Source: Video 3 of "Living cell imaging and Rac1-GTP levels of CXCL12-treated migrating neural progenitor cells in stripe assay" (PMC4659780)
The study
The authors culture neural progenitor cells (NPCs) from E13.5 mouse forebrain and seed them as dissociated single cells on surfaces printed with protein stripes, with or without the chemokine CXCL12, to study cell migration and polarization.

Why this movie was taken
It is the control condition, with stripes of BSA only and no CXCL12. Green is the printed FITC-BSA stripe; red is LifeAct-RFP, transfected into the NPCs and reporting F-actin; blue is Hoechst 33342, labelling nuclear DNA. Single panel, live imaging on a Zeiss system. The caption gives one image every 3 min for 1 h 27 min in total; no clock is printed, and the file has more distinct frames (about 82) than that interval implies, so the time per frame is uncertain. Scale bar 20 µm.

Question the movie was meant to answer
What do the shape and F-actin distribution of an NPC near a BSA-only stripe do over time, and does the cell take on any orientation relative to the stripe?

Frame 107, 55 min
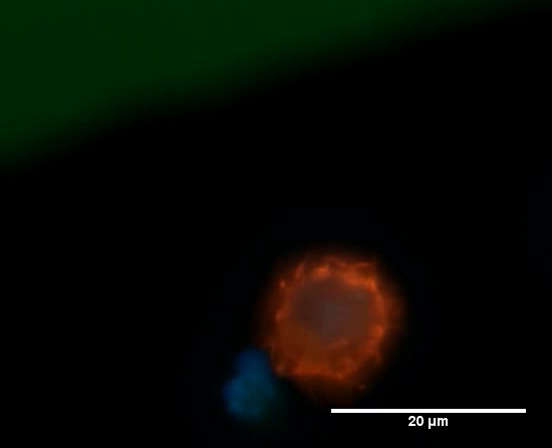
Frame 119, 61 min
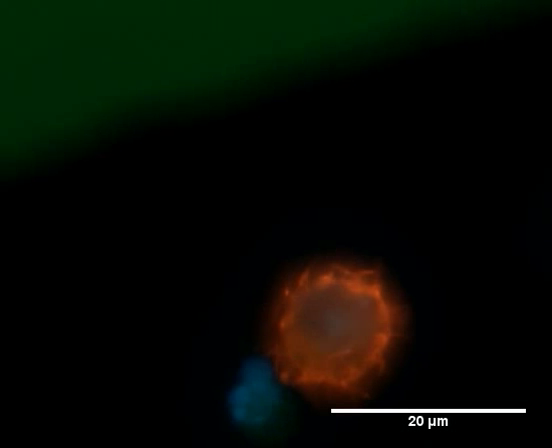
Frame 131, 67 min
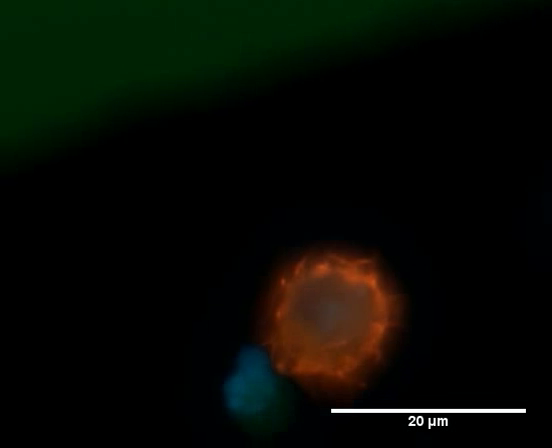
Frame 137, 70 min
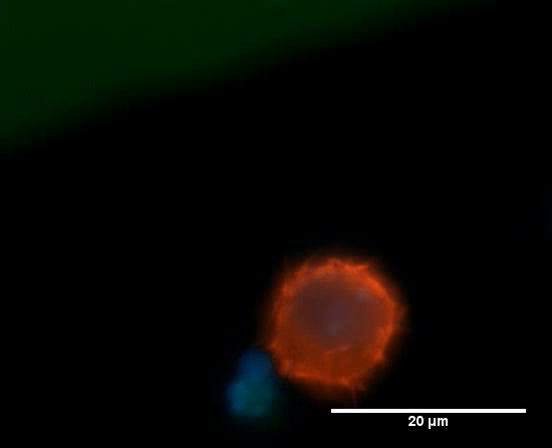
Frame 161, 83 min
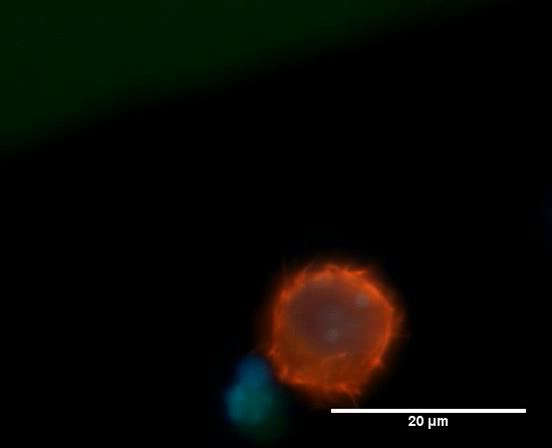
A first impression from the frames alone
Both cells gain FITC-channel signal while the printed FITC-BSA stripe dims. Seen: from about 48 min the neighbour, and more weakly the whole progenitor, gain FITC-channel signal exposure after exposure. Over the same period the stripe mostly dims, so illumination or gain changes alone cannot explain the rise, although 70 and 87 min include shared brightness steps. Known: Hoechst can convert to a green-emitting form under UV (PMC6392149), and autofluorescence can increase under stress (PMC6092379). Inference: light accumulated from the first exposure should give a rise from the start, so the late onset points to a physiological transition, such as stress, permeabilisation or uptake, or to a display threshold hiding an earlier slow rise. FITC-BSA shed from the stripe and bound or taken up by cells would also link the two trends.

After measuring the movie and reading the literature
Green rise looks real, its start is unreadable
In one control movie, a neural progenitor and the small object touching it become greener while the green stripe fades; display changes do not explain all of this, but weak green is cut off from the picture, so neither when the rise began nor what causes it can be read from the file.

This is one progenitor and one neighbour in one movie, and the decisive tests (raw counts, cells without Hoechst or without FITC, spectra, a viability dye) cannot be run on the file. The cause is therefore untested.

What is seen: after removing the fixed green share of the red and blue colour tables, green is about zero in both cells for 15 of 15 exposures, then rises from frame 94, to 19 units in the neighbour and 12 in the progenitor at frame 131, while the stripe falls from 40 to 35. The rise is not unbroken: at frame 137 the progenitor loses nearly all of it for two exposures.

Could display scaling do this? I used the stripe as a ruler at every step. In the constant-focus block, both cells rise more than the stripe predicts in 6 of 6 steps; the neighbour does so in 11 of 13 steps overall. The neighbour-minus-progenitor difference, which a shared offset cannot change, grows from 3.5 to 7.2. So the reader's claim that scaling is not the whole story is supported. Against it, brightness gain inside the neighbour is only 1.09 from frame 113 to 131, and stripe gain mixes bleaching with scaling, so a falling black level could account for part of the rise.

The sudden start is unreadable. Empty background is clipped to zero, brighter neighbour pixels emerge first, and blue light from the progenitor was already rising, all of which favour a slow change crossing a cutoff. Yet the net display shift from frame 82 to 94 is only 2.2 units, less than the neighbour's jump, and larger earlier shifts revealed nothing. A threshold effect is favoured at about 0.6, not shown.

Green fills a Hoechst-poor lobe of the neighbour and has weak or no correlation with blue in the progenitor. In the neighbour, however, green and blue correlate moderately, so converted Hoechst, whose product is proportional to light dose, may contribute there. Autofluorescence linked to light or damage is the leading inference, because stress-linked green autofluorescence is known in human cells. Capture of shed FITC-BSA is not excluded, but a fading stripe is equally expected from bleaching. That the neighbour is dying is inferred from its shape.

The one comparable movie shows no sustained rise, though it is clipped too. The paper does not mention the change; all three figures were viewed, and the relevant one ends at 9 min. The nearest opened paper is PMC6092379. What remains is one instance of a known kind of signal and a reason to keep unlabelled controls and raw scaling.

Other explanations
1. Display only (falling black level over constant signal), about 0.2. For: large additive offsets; a hidden fall with stripe bleaching could give the neighbour's rise if the black level were about 55 units (my arithmetic). Against: 6 of 6 steps above stripe prediction and neighbour-minus-core doubling.
2. Hoechst photoconversion as main source, about 0.15. For: product is proportional to light dose. Against: green in Hoechst-poor lobe; weak correlation with blue in the progenitor (0.38, 0.16, -0.01). For it in the neighbour: moderate correlation (0.53-0.65) and only 7-13% of its green lies where blue is below 15.
3. FITC-BSA shed and captured, about 0.2. For: cytoplasmic green with a fading stripe. Against: bleaching predicts the same stripe fading; the one progenitor granule measured is also blue.
4. Sudden physiological transition at 48 min, about 0.1-0.15. For: the onset is not fully accounted for by the stripe offset. Against: no red or blue change in either cell at frame 94.
5. Refocus: does not start the rise (frames 70-93 give zero), but probably contributes to the drop at 137, which the stripe map does not explain.
6. Colour-table bleed-through: excluded by constant-ratio unmixing.

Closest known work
Nearest: PMC6092379 (opened): green autofluorescence rises in stressed bacteria, yeast and HeLa cells. Same channel and direction; differs in chemical stress, flow cytometry and no light dose series. PMC12407279 (passages opened): time-lapse autofluorescence rise as a phototoxicity readout, in chicken tissue under near-infrared light. PMC6392149 (opened): Hoechst 33342 turns green under 405 nm in U2OS nuclei. PMC4246133 (passages opened): Hoechst 33258 green product proportional to light dose. PMC4931842 (abstract only): blue autofluorescence near death in C. elegans. Left as new: only one instance in a stripe-assay control, cause unidentified.

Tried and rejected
Withdrawn: that the stripe maps reproduce the neighbour's two jumps almost to the unit. That came from two chosen steps; with better stripe alignment and all 13 steps, the 131-137 map is gain 1.05, offset -4.9 (not 1.22, -11.0), predicting 15.2 against 12.8 seen. Withdrawn: that display shift alone explains the progenitor's loss of green at 137. Narrowed: neighbour-minus-core now starts at 107, because at 94 and 100 the core was only 37% and 81% above cutoff. Start-time extrapolation disagrees between cells, so not used as a date. Bleed-through and the frame 70 refocus rejected as causes. The first mmc3 run used other unmixing coefficients, redone; one script failed partway and was rerun.

